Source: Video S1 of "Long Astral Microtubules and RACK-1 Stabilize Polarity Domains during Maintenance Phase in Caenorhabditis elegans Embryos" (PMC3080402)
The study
The authors film living one-cell C. elegans embryos and use feeding RNAi to deplete the scaffolding protein RACK-1 and other proteins, some of which affect microtubules. They ask whether these treatments alter where polarity proteins sit at the cell cortex during the first cell cycle.

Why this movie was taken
It is the untreated control for the PAR-6 experiments, to be compared with a rack-1(RNAi) embryo. The embryo expresses PAR-6-GFP; PAR-6 is one of the conserved PAR polarity proteins, and the grey-level signal reports where it is. Single panel, one embryo, spinning disk confocal, 63x objective. Each frame is a maximum projection of 4 planes 0.5 µm apart, taken at the cortex. Frames are 20 s apart; 57 frames, so about 19 min. Anterior is to the left and posterior to the right. There is no printed clock or scale bar.

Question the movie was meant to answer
How is PAR-6 distributed over the cortex of a normal embryo, and does that distribution change or stay the same as the first cell cycle proceeds?

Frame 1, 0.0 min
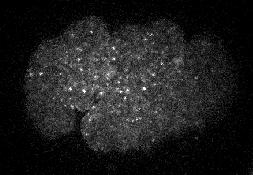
This one-cell embryo is about to divide its cortex into two domains. In other work, PAR-6 acts with PAR-3 and the kinase PKC-3 at the anterior, while PAR-1 and PAR-2 hold the posterior, and each group excludes the other. PAR-6 starts out all over the cortex. Cues from the sperm-derived centrosome then locally weaken actomyosin contraction, and the cortex flows toward the anterior, carrying PAR-6 complexes with it. After this establishment phase, mutual exclusion and CDC-42 maintain the boundary until division. The experiment asks where PAR-6 sits in a normal embryo and whether its domain holds or shifts, as the reference for RACK-1 depletion.

The embryo is probably in establishment already. Its actomyosin cortex is contracting strongly, since deep infoldings notch the surface on both sides, the ruffling typical of this stage. PAR-6-GFP forms discrete puncta over a weak diffuse signal, and these are spread through the anterior and middle of the embryo but scarce at the posterior end, which is also dimmer and has a smoother outline. That fits PAR-6 beginning to clear from the posterior, although a posterior cortex curving out of the thin imaged slice could also dim it. One frame cannot show flow, so movement of the puncta is the next test.

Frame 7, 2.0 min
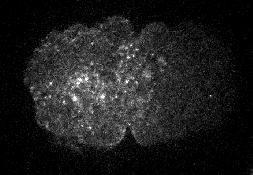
PAR-6 is being carried toward the anterior by cortical flow, so the embryo is well into establishment. Two broad PAR-6 patches near the domain edge travel anteriorly together, by about 7% of embryo length per minute, or 3 to 4 µm/min if the embryo is about 50 µm long. The almost punctum-free posterior region widens behind them. Because its edge advances while the posterior outline stays put, the earlier alternative of cortex curving out of the slice cannot explain the change.

The ruffling cortex retreats with PAR-6. Furrows at its posterior edge shift toward mid-embryo, while an anterior infolding closes within the first minute. The smooth posterior cortex has probably relaxed, leaving the anterior network to contract and pull.

In the anterior, scattered puncta give way to brighter clusters by 1.7 to 2.0 min. Contracting actomyosin probably gathers PAR-6 complexes together, though new oligomerization could contribute. The mid-embryo indentation may be an early pseudocleavage furrow.

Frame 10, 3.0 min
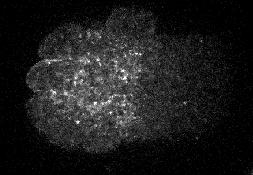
Cortical flow is still carrying PAR-6 forward: the posterior edge of its domain retreats by roughly a tenth of embryo length, to just past mid-embryo. A lone punctum in the cleared posterior moves the same way in successive frames, by about 12% of embryo length (near 6 µm/min for a 50 µm embryo). If it is one particle, the posterior cortex is itself flowing, so clearance is not only PAR-6 dissociating there, though local loss may contribute.

The anterior cortex meanwhile ruffles harder. By 3.0 min, infoldings divide the anterior pole into lobes, while the posterior outline stays smooth. PAR-6 now lines up in thin tracks, one running inward from a polar infolding. These are probably cortical folds, whose apposed membranes would look brighter without extra recruitment.

The deep mid-embryo indentation shrinks by 2.3 min and is gone by 3.0 min, so it was a transient ruffle, not the early pseudocleavage furrow I suggested.

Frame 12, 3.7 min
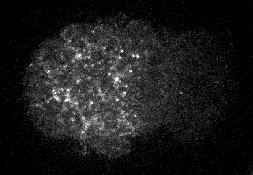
Anterior flow of PAR-6 slows over this interval. The posterior edge of its domain stays near mid-embryo, and a bright pair of puncta at that edge barely moves. A cluster just inside the domain advances only about 3% of embryo length in 40 s, roughly 2 µm/min for a 50 µm embryo. The lone posterior punctum, if it is the same particle, gains less than that and shifts mostly sideways. This could be a brief pause, since actomyosin contracts in pulses, or the domain nearing its maintained boundary.

The anterior cortex meanwhile relaxes its polar folds. The long infolding tightens into a bright line at 3.3 min, then is gone by 3.7 min as the pole rounds out, though a lateral lobe remains. Such rapid loss supports the reading of that track as a membrane fold rather than a stable PAR-6 filament. PAR-6 now appears as many separate, sharp puncta and small clusters, probably partly because the smoother cortex lies flatter in the imaged slice.

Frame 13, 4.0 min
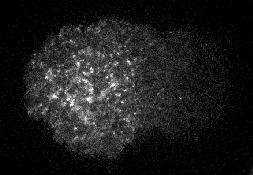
Anterior flow of PAR-6 resumes only weakly. Bright puncta at the domain's posterior edge move forward about 1.5–2% of embryo length in 20 s, roughly 2 to 3 µm/min for a 50 µm embryo, while the edge of the domain itself stays put. This looks like a partial recovery between contractile pulses, although arrival near a maintained boundary is not excluded. The same puncta shift sideways by about 2–3%, much of the anterior shifts the same way, and so does the lone posterior punctum, by about 2% with almost no advance. This reverses the punctum's sideways direction in the previous step. A shared sideways drift suggests the cortex, or the whole cell, is turning slightly about its long axis.

Within the anterior, PAR-6 regroups from scattered puncta into denser clusters, an arc and a short oblique band. Local actomyosin contraction probably gathers the complexes, although shallow folding could also brighten the band. Ruffling continues: the lateral notch seen at 3.7 min fills out as a new one opens nearer the anterior pole, while the posterior stays nearly free of puncta.

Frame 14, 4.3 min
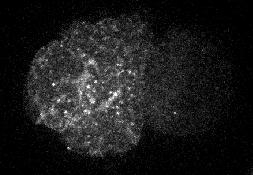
The cortex now turns sideways more than it flows forward. The oblique PAR-6 band, a cluster beside it and puncta at the domain's posterior edge, if matched correctly, all shift the same way across the long axis by about 5–6% of embryo length in 20 s. The lone posterior punctum shifts about 7%, advancing under 3%. The cell outline does not follow, so this strengthens the idea of turning about the long axis, whether of the cortex or the whole cell. Chiral actomyosin torque is known to turn zygote cortex, but cannot be identified as the cause here.

The PAR-6 boundary makes no clear anterior progress, fitting another pause in flow. Inside the domain, the arc breaks into separate puncta while the band sharpens, probably by local contraction or folding. The anterior stays lobed, and indentations now flank both sides near the PAR-6 boundary. They could begin a pseudocleavage furrow, but earlier ruffles there proved transient.

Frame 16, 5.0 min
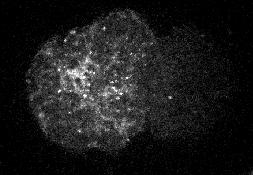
The PAR-6 cortex reverses its turn about the long axis, while its boundary holds near mid-embryo with no clear anterior advance. The lone posterior punctum, if it is one particle, moves back by about 3–4% of embryo length in each 20 s step, opposite to its shift before 4.3 min, and gains only about 2–3% anteriorly, all in the second. The anterior PAR-6 network goes back the same way, by roughly 1–2% in the first step and mostly 2–5% in the second, and the cell outline does not follow. The cortex or the cell inside its shell therefore rocks rather than rotating steadily. A rocking motion fits poorly with a constant chiral torque, which in other work turns the zygote cortex with a preferred handedness (PMC4269833); shifting contraction pulses pulling the cortex to and fro are a likelier guess.

Inside the domain, the oblique PAR-6 band breaks into puncta, whereas nearer the pole PAR-6 condenses into a bright mesh with dark gaps. An actomyosin contraction pulse probably gathers it, though folding could contribute.

One anterior infolding smooths out, but the paired indentations at the PAR-6 boundary persist through all three frames. A pseudocleavage furrow is therefore more plausible, though still unproven.

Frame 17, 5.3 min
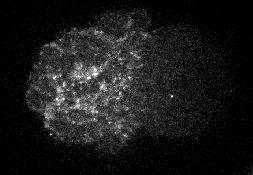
The posterior cortex pauses in both its turning and its forward flow. The lone posterior punctum, if it is still one particle, moves only about 1% of embryo length, after about 4% sideways in each of the two previous steps. The PAR-6 boundary also stays near mid-embryo. A stop this abrupt suits pulsed cortical force better than steady rotation, though one particle is thin evidence.

The anterior cortex stays active. The dense PAR-6 mesh breaks up into separate clusters around a darker centre, probably as one contraction pulse relaxes and its network disperses. A new oblique PAR-6 track runs from the lateral side to the brightest remaining cluster. Because it lines up with an infolding that now sets off a dim lateral lobe, it is probably another membrane fold, with little need for extra recruitment. A second lobe bulges at the anterior pole.

The paired indentations at the PAR-6 boundary persist, adding modest support for a pseudocleavage furrow.

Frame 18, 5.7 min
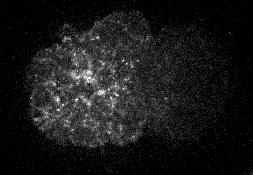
Forward flow of PAR-6 resumes in the posterior cortex while the anterior cortex turns, now in the opposite direction to 4.3–5.0 min, so the last stop was the turning point of a rocking motion. The lone posterior punctum, if it is the same particle, advances about 3% of embryo length, near 4 µm/min for a 50 µm embryo, but shifts only about 1% sideways. Several anterior clusters, if matched correctly, shift about 2–4% sideways. This uneven movement favours cortical shear over rigid whole-cell rotation. The punctum also dims, either losing PAR-6 or leaving the imaged slice. The domain boundary makes no clear advance.

The anterior infolding opens: its oblique PAR-6 track vanishes and the lateral lobe joins the surrounding surface, supporting a fold. The bright cluster at its inner end survives, so that signal is probably real PAR-6 accumulation. The polar lobe flattens too, while a new lateral notch opens nearer the pole.

The paired indentations at the PAR-6 boundary persist, still consistent with pseudocleavage.

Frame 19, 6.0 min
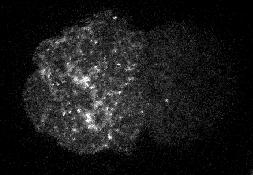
The anterior PAR-6 cortex turns quickly while the posterior cortex almost stops, so the cortex is again shearing rather than rotating as one shell. If matched correctly, the main PAR-6 cluster shifts sideways about 3% of embryo length, and clusters farther along the direction of turning shift about 6–7%. The lone posterior punctum moves only about 1%, with no anterior advance. It also brightens again, so its earlier dimming was probably a focus change or noise, not PAR-6 loss.

The larger shift of the leading clusters also stretches the cortex between them and the main cluster. One of these leading clusters becomes denser, probably through a local actomyosin contraction that pulls in neighbouring complexes.

A new infolding splits the anterior pole into two lobes, and PAR-6 lines its inner continuation, probably as folded membrane. The notch seen nearer the pole at 5.7 min fills out, as transient ruffles do. By contrast, the paired indentations at the PAR-6 boundary persist, strengthening the case for pseudocleavage, while the boundary itself holds near mid-embryo.

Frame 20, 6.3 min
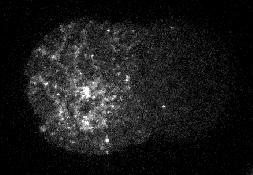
The anterior cortex relaxes its infoldings at the surface while it keeps turning, and PAR-6 on it is now being compressed rather than stretched. If matched correctly, the main PAR-6 cluster shifts sideways about 5% of embryo length and puncta behind it about 6–7%, but the leading cluster moves only 1–2%. The gap between the clusters therefore narrows, reversing the previous step. The main cluster also becomes more compact, probably as converging actomyosin gathers complexes. The posterior cortex joins in: its lone punctum moves sideways about 3% and anteriorly 1–2%.

The polar cleft disappears and the anterior rounds out. Of the paired indentations at the PAR-6 boundary, one flattens almost completely and the other leaves a shallow shoulder. They have lasted about 2 min, on both sides and at the junction of ruffled and smooth cortex, much longer than the anterior ruffles. In other work the pseudocleavage furrow relaxes as the pronuclei meet (PMC2323969), so this flattening fits a pseudocleavage furrow that is now regressing; the pronuclei are out of view, so the stage cannot be confirmed. Puncta at the domain edge advance slightly, but the boundary shows no decisive shift.

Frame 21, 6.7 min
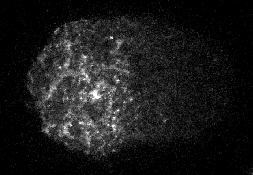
The posterior cortex turns about the long axis much faster than the anterior, with little or no anterior flow. The lone posterior punctum, if it is the same particle, moves sideways about 7% of embryo length, as fast as at 4.0–4.3 min, but does not advance. It also dims, either losing PAR-6 or turning out of the imaged slice. The middle of the anterior PAR-6 network shifts the same way by only about 1–2%, so the two halves of the cortex are shearing past each other. The PAR-6 boundary still holds near mid-embryo.

The anterior network also rearranges. The brightest cluster now lies about 5% nearer the boundary, so either local contraction pulled it against the usual flow or a neighbouring patch condensed while the old one dispersed. The other dense cluster breaks into puncta around dark gaps, probably as a contraction pulse relaxes.

A new curved PAR-6 track runs inward from near the anterior pole, where the outline becomes uneven. It is probably another fold, although a band of gathered complexes is possible. One faint shoulder persists near the boundary while the indentations there have nearly gone, as expected of a regressing pseudocleavage furrow.

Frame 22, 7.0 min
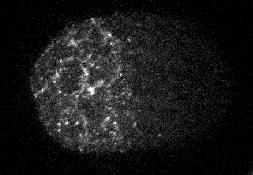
The posterior cortex keeps turning and regains some anterior flow. Its lone punctum, if still one particle, moves sideways about 7% of embryo length and anteriorly 2–3%. The brightest anterior PAR-6 cluster does not share this turn. If matched correctly, it shifts about 1–2% anteriorly and slightly the opposite way, so the cortex is shearing, with local contraction possibly adding to the difference. Counter-rotation of the two halves is known from chiral cortical flow (PMC4269833), but one brief step cannot establish it here.

The anterior PAR-6 network coarsens into strands around dark gaps. The curved track seen at 6.7 min becomes part of a beaded ring, roughly 7 to 8 µm across for a 50 µm embryo, that joins the bright cluster. Contracting actomyosin probably draws complexes into strands and leaves depleted patches, although the rim of a shallow bulge could look similar. As the anterior outline smooths while the ring sharpens, a simple polar fold now explains that track less well.

The last shoulder near the PAR-6 boundary fills out, completing the loss of the paired indentations and fitting regression of a pseudocleavage furrow. The boundary retreats slightly on one side but still lies near mid-embryo.

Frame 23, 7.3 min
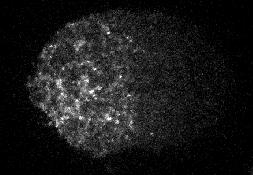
Anterior flow returns to the posterior cortex while its turning nearly stops. The lone posterior punctum, if it is still the same particle, advances about 4% of embryo length, near 6 µm/min for a 50 µm embryo, but moves sideways less than 1%. A punctum at the domain edge advances about 2%, whereas the main anterior PAR-6 cluster and its short arm stay almost still. The flow therefore weakens toward the anterior, so cortex is probably being compressed near the PAR-6 boundary, which itself still lies near mid-embryo.

The beaded PAR-6 ring loosens: its strands break into puncta and broader clusters, and its dark centre partly fills. It was thus a brief arrangement of the network, probably dispersing as contraction relaxed.

The anterior cortex contracts elsewhere. The outline flattens and indents on one side of the pole, leaving the pole and a lateral region protruding, and PAR-6 clusters crowd beside the indentation. Actomyosin probably gathers them there, although folding cortex could bring more membrane into the slice.

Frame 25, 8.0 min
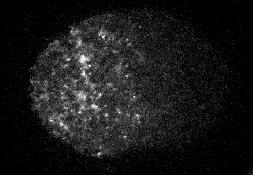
The anterior PAR-6 network contracts locally, while the edge of its domain stops retreating and begins to slip back toward the posterior. After reaching its most anterior position at about 6.7 to 7.3 min, near 53–55% of embryo length, the edge lies roughly 3–4% farther back by 8.0 min, and puncta at the edge move posteriorly by 2–3% in the last step. Anterior flow has evidently ended for now, and the pulled-in cortex is probably relaxing.

By 7.7 min, scattered clusters join into a beaded band along the long axis on one side, and a bright patch forms toward the other, where smaller clusters lay before. Contracting actomyosin probably gathers the complexes. By 8.0 min the band has broken into separate puncta, so it was short-lived.

As it breaks, a cleft opens in the opposite lateral surface, and beaded PAR-6 runs inward from it across the long axis, through the bright patch. The patch preceded the open cleft, so real accumulation probably contributes. Since this cleft lies well anterior to the boundary, it looks like another ruffle.

The indentation near the pole fills out by 7.7 min, yet clusters persist beside it, favouring PAR-6 gathering there over folded membrane alone. The lone posterior punctum can no longer be identified, through PAR-6 loss or movement out of the slice.

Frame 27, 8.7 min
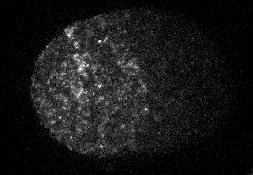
The anterior cortex relaxes, and the PAR-6 domain expands back slightly toward the posterior. Its edge lies near 59% of embryo length by 8.3 min, about 5% behind its most anterior position, and stays there at 8.7 min. A punctum at the edge, if matched correctly, moves posteriorly by about 3% by 8.3 min and 1% more by 8.7 min. This fits recoil of the cortex as the anterior-directed pull ends, so establishment is probably over; diffusion of PAR-6 past the old edge could add to it.

The lateral cleft is still open at 8.3 min but has smoothed out by 8.7 min, confirming a transient ruffle. The beaded PAR-6 track running inward from it stays after closure, so gathered complexes, not just folded membrane, account for much of it. Elsewhere many puncta and clusters fade into a more even, granular signal. Weaker contraction and cluster disassembly would both fit, as in other work where anterior PAR clusters disperse after establishment (PMC7859328), though bleaching or a focus change could also dim them.

Several puncta on one side shift sideways by about 3–5%, while a bright punctum on the other moves about 3% the opposite way. This suggests circumferential convergence rather than uniform turning.

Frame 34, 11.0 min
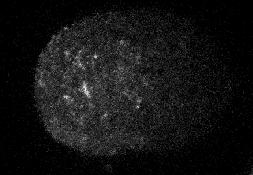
The embryo has probably moved from establishing its PAR-6 domain to maintaining it. The PAR-6 boundary still lies just past mid-embryo, without lasting retreat, while the anterior outline has stayed nearly free of infoldings. Strong actomyosin contraction has evidently subsided, yet the domain holds. In other work, mutual exclusion and CDC-42 keep it in place at this stage.

Anterior PAR-6 meanwhile goes from clustered to diffuse. Clusters are bright at 9.0 min, so the fading noted at 8.7 min was partly temporary, but by 10.0 min most have broken up or dimmed. In other work, PLK-1 disperses PAR-3 clusters at the transition to maintenance (PMC7859328), which would release PAR-6 from clusters. Bleaching or a focus change could add to the overall dimming, but one cluster condenses into a short, bright bar by 11.0 min, so some local gathering persists.

From 10.0 to 11.0 min, this cluster moves sideways by about 5% of embryo length and a punctum near the boundary, if matched correctly, by about 7–8% the same way, without advancing. The direction is opposite to the turn at 6.3 to 7.0 min, so slow turning outlasts the anterior flow but has no fixed direction.

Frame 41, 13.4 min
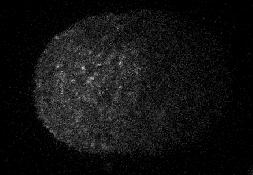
The embryo maintains its PAR-6 domain, although the edge moves a little. Between 11.0 and 12.0 min it retreats anteriorly by about 3% of embryo length, more along the middle of the imaged face, then stays near 56–57% to 13.4 min. The punctum near the boundary, if matched correctly, advances about 5–6% in the same minute, near 3 µm/min for a 50 µm embryo, so weak anterior flow persists and probably carries the edge with it. The main cluster barely advances, suggesting local compression. The outline remains largely smooth, with no cleavage furrow.

PAR-6 within the domain becomes more diffuse. A fine-grained anterior signal persists as the larger clusters dwindle, fitting other work in which a diffuse, CDC-42-dependent population of PAR-6 and PKC-3 dominates at this stage (PMC5563072). The overall anterior signal hardly falls over this interval, so bleaching explains little of the change from clusters to diffuse signal.

Clustering has not stopped, however. The bar-shaped cluster loosens and dims by 12.0 min. A compact bright cluster then occupies nearly the same place at 12.7 and 13.0 min, before giving way to small puncta by 13.4 min. Weak contraction pulses probably regather complexes briefly.

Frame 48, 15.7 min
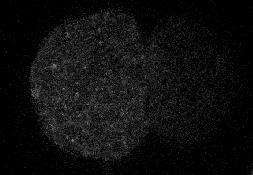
The embryo has begun cytokinesis, and it cuts close to the PAR-6 boundary. The outline is smooth at 14.0 min, one side is slightly indented by 14.4 min, and by 14.7 min shoulders appear on both sides just past mid-embryo; they deepen into clefts by 15.7 min. This sustained, paired ingression is unlike the ruffles, which came and went. A contractile actomyosin ring is probably closing, its position set in other work by the anaphase spindle, which PAR polarity shifts posteriorly. The cut therefore leaves a larger anterior cell holding most cortical PAR-6 and a smaller, dimmer posterior cell, so polarity has lasted into division. Separation is not yet shown complete.

Just before the furrow, between 13.7 and 14.4 min, PAR-6 signal over the anterior drops by about a quarter and its edge becomes less sharp, while the posterior hardly changes. The anterior had been nearly steady for almost 3 min, so bleaching alone does not explain the drop. PAR-6 may leave the anterior cortex, or that surface may curve out of the imaged slice as the cell changes shape.

The anterior pole also indents at 14.7 min and rounds out by 15.0 min, probably a brief contraction of the anterior cortex as the furrow starts. PAR-6 briefly gathers into a loose strand at 13.7 min, then breaks up, leaving mostly weak, fine-grained signal with few puncta.

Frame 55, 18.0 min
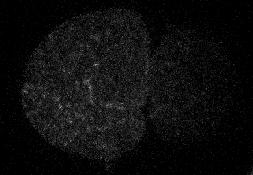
The embryo now divides into two unequal cells that inherit different cortices. The clefts seen at 15.7 min join by about 16.0 to 16.4 min into a continuous border across the imaged surface, and it stays put to 18.0 min. The larger anterior cell, AB, carries PAR-6 over its surface up to this border, while the posterior cell, P1, remains dim. The cortical slice cannot show whether the furrow has sealed deeper inside.

PAR-6 in AB goes from nearly uniform to modestly clustered again. Only a few puncta remain at 16.4 and 16.7 min. More appear at 17.0 and 17.4 min, and at 18.0 min beaded strands form an arc around a darker patch, partly prefigured by a short row at 17.7 min. The strands do not reach the outline, so folding is less likely than gathering by renewed actomyosin contraction. In other work PLK-1 disperses PAR-3 clusters during maintenance (PMC7859328), so clusters could also reform if that activity falls after mitosis, but nothing here reports it. Because bleaching cannot reverse, the earlier loss of clusters was probably at least partly real disassembly.

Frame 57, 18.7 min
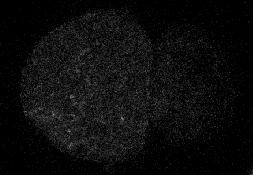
AB's renewed PAR-6 clustering proves brief. By 18.4 min the arc of strands has broken up, leaving a loose patch and a few puncta, and by 18.7 min only scattered puncta remain over a weak, even signal. The patch, if it is the arc's posterior arm, has shifted sideways about 7% of embryo length, so AB's cortex is probably still moving. A short contraction pulse probably gathered these complexes, so lasting PAR-3 cluster reassembly after mitosis is not shown.

AB's anterior side flattens and indents at 18.4 min, then rounds out, again suggesting transient contraction. The border with P1 stays in place, while one lateral cleft looks shallower, perhaps because the daughters press together.

Across the movie, PAR-6 first retreats from the posterior to about 53% of embryo length, slips back by about 5% as strong contraction ends, then stays just past mid-embryo through division, although its clusters and cortex keep rearranging. AB is still about twice as bright as P1, against more than three times before division. That fall is probably partly bleaching and partly the steady background in P1, so it need not mean PAR-6 is entering P1.

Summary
The embryo uses contractile cortical flow to make a PAR-6 domain, then maintains that domain through division. At 0.0 min PAR-6 puncta cover the anterior and middle of the ruffling cortex and are already scarce posteriorly. Between 0 and 3 min the domain edge and its puncta move anteriorly, leaving the posterior cortex cleared and smooth. Flow then becomes intermittent, while anterior PAR-6 gathers and disperses, probably with actomyosin pulses. Paired indentations at the boundary last from about 4.3 to 6.0 min and then flatten. This fits a pseudocleavage furrow, which in other work relaxes as the pronuclei meet (PMC2323969). As large infoldings disappear by 8.7 min, the edge slips back posteriorly by about 5% of embryo length. Clusters mostly give way to diffuse signal by about 13 min, fitting known dispersal of PAR-3 clusters by PLK-1 (PMC7859328). The domain persists without strong ruffling, probably through the known CDC-42 and mutual-exclusion pathways. Anterior signal drops by about a quarter between 13.7 and 14.4 min. Cytokinesis is clear on both sides by 14.7 min, and by about 16.4 min a border separates larger AB from smaller P1. PAR-6 briefly reclusters in AB near 18 min.

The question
PAR-6 is enriched over the anterior cortex, and its distribution first changes, then holds with small shifts. Its edge retreats from about two-thirds of embryo length at 0.0 min to roughly 57% at 4.3 min and 53% at 6.7 min, returns to about 59% at 8.7 min, and lies near 56–57% at 12–13 min. At 18.7 min AB is about twice as bright as P1, with their border near 60%.

The movie answers clearly for establishment and early maintenance, but partly for late stages, when weak contrast obscures the edge. It shows one embryo and one cortical face, and cannot reveal RACK-1's role without the depleted embryo.

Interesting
1. The PAR-6 edge moves back posteriorly at 7.3–8.3 min, just as ruffling ends. This could be recoil of the cortex or spread of PAR-6. The shift is fairly certain, its cause is not. The study's GFP-PAR-2 control also shows its boundary moving posteriorly and later returning, so the rebound may be normal. Imaging myosin and both PAR groups together would test recoil.

2. PAR-6 cortex moves sideways as well as anteriorly, and the direction reverses. The posterior punctum shifts by about 9% of embryo length one way (3.7–4.3 min), 7% back (4.3–5.0 min), then about 18% the first way (5.3–7.0 min). The anterior joins the earlier swings but largely not the last. Rocking by contraction pulses plus shear fits better than steady rotation by chiral torque, but this is a guess. Faster imaging of myosin and yolk granules would separate cortical from whole-cell movement.

3. A single bright PAR-6 punctum can be followed in cleared posterior cortex in every frame from 1.7 to 7.3 min, advancing about 30% of embryo length. It may be a slowly exchanging PAR-3 cluster resisting PAR-1. Its identity across frames is likely, given no rival nearby. PAR-3 colabelling, single-particle tracking and PAR-1 depletion would test this.

4. AB briefly reclusters PAR-6 around 17.0–18.0 min. This could mean renewed contraction or early PAR-3 cluster reassembly. The clustering is weak but visible, its cause unknown. Imaging PAR-3 and myosin together, with acute contractility inhibition after cytokinesis, would distinguish them.

